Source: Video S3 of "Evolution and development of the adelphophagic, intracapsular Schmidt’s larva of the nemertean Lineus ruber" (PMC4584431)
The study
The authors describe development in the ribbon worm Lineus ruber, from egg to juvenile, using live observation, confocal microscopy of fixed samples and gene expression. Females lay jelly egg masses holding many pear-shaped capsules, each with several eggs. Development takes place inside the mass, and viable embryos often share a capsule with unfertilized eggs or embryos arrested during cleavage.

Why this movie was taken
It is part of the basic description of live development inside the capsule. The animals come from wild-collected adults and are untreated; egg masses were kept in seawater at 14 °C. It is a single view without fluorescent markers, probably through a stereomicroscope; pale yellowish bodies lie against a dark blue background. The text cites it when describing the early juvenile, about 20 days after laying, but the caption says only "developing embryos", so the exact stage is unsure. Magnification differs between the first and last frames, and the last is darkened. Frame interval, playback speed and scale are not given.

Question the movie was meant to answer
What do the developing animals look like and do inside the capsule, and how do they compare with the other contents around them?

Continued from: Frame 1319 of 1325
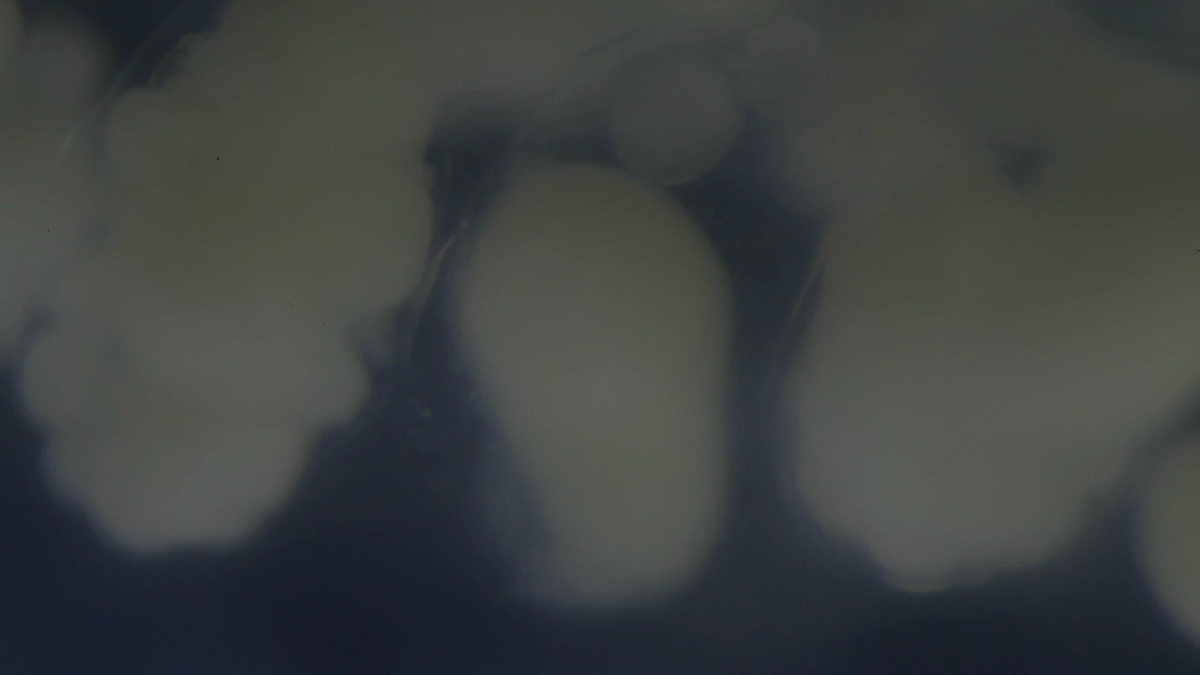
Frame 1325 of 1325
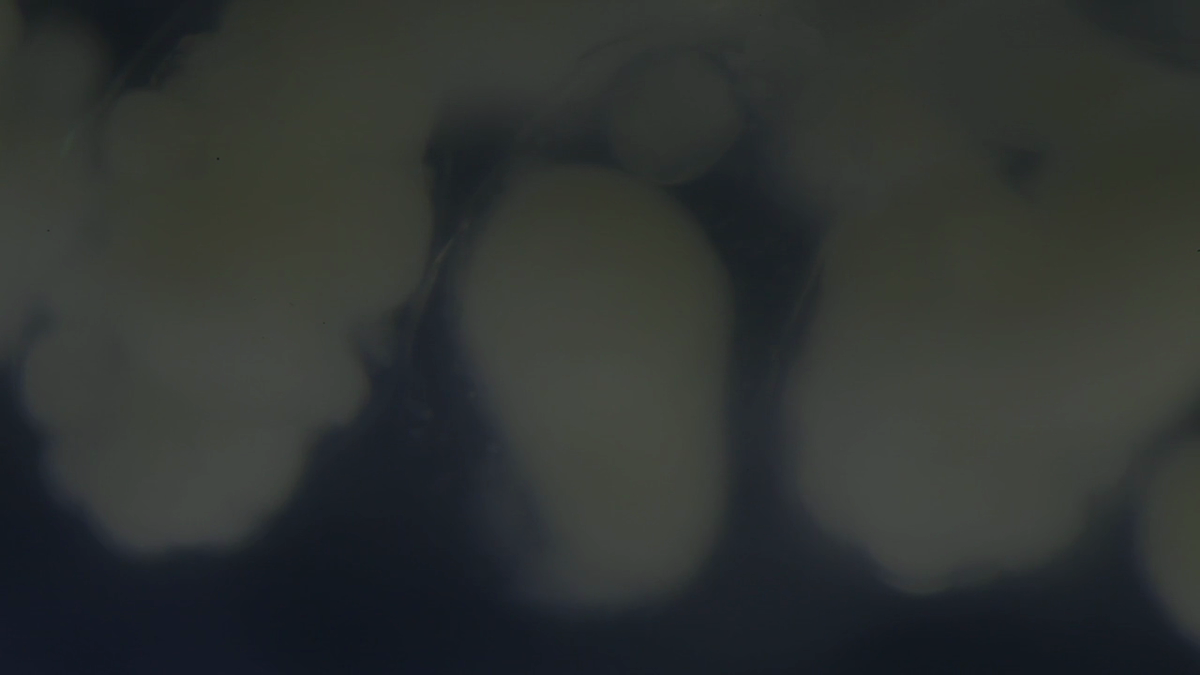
The animals show no resolvable turning, bending or feeding over these last six frames. The central animal keeps its tapered trunk and shoulder, the nurse-egg clusters keep their lobes and clefts, and the clear sphere stays at the animal's upper end. The lobes look flatter only because the fade-out lowers contrast everywhere, so the clusters aren't fusing or losing yolk.

Across the whole movie, slow, intermittent reorientation sets the smooth bodies apart from the nearly stationary clusters. That supports living embryos beside passive provisions, probably unfertilized eggs or arrested siblings. Ciliary rolling remains the likelier cause, since no twitch was seen, but neither cilia nor muscle was resolved. Other work shows that the larvae swallow such siblings. Here the opaque, yolk-rich trunks are compatible with earlier feeding, but no ingestion is visible, and the exact stage remains unsure.

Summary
A *Lineus ruber* egg mass houses developing embryos beside siblings that failed to develop. Other work shows that the Schmidt's larva can feed on siblings in its capsule and builds a juvenile from separate discs inside a temporary epidermis, which it sheds after about 18–20 days (PMC5104510). Here, smooth yolk-rich bodies reorient slowly and intermittently, while the knobbly clusters keep their lobes and places.

From frame 62 to 380 the central animal changes from a bean to a waisted form and uncovers a separate clear sphere behind it; the waist is shallower again by 554. At the row's end, a smooth animal with a clear end turns off a second yolky body behind it, mostly between about frames 395 and 610; these are probably two overlapping animals, not one folded. From about frame 757 to 802, enlargement is magnification (about 1.6-fold), not growth. By frame 974 the central animal has rolled into a full oval. After a dissolve near frame 1025 it turns slightly by 1184, then nearly holds still. Brief jolts near frames 391, 601, 890 and 1190 move everything together. The final darkening is a fade-out. Ciliary rolling is likely, but cilia and muscle are unresolved. Frame interval is unknown, so no rates can be given.

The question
The movie answers partly. The viable animals appear as smooth, opaque, bean-shaped to oval bodies, some with a translucent margin or end. They turn slowly in place and may bend; frames 62, 221, 380, 554, 713 and 974 show this best. The surrounding clusters are lobed, hold their arrangement and show no movement of their own, as expected of unfertilized eggs or arrested embryos (compare 62 with 554). A pale sphere also shifts, so movement alone does not identify a viable embryo.

No swallowing is seen. In the same paper's hatching movie, opaque lobed clumps of similar appearance still lie in the egg mass beside fully formed juveniles, so some failed siblings probably go uneaten. Mouth, eyes, cilia and individual capsule boundaries are not clearly resolved, so stage, feeding and capsule sharing remain unsettled.

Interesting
1. The clear sphere drifts away from the large bent neighbour from about frame 1063 to 1200, then back toward it until about 1303, by roughly a quarter and a fifth of its own width, while the trunk scarcely turns. The reversal coincides with a jolt of the preparation, so disturbed fluid or a tethering membrane is as likely as ciliary currents or its own cilia. The movement is certain; its cause is a guess. Tracer beads, high-speed imaging and reversible ciliary inhibition, without handling, could test this.

2. The sphere is translucent and rimmed, unlike the opaque lobes. It could be a yolk-poor egg, an arrested embryo or a vesicle, meaning that failed siblings may differ as food. My confidence in its identity is low. Isolating such spheres for nuclear, membrane and yolk staining would help.

3. Fuzzy material, including a rounded pale lump, follows the central animal's lower flank from the start to the end (compare 62, 554, 838 and 1184). It could be loosened larval epidermis, which would suggest metamorphosis, or merely debris. I am fairly sure that it persists, but unsure that it is tissue. Sectioning, or labelling larval epidermis and following it live, would distinguish these.

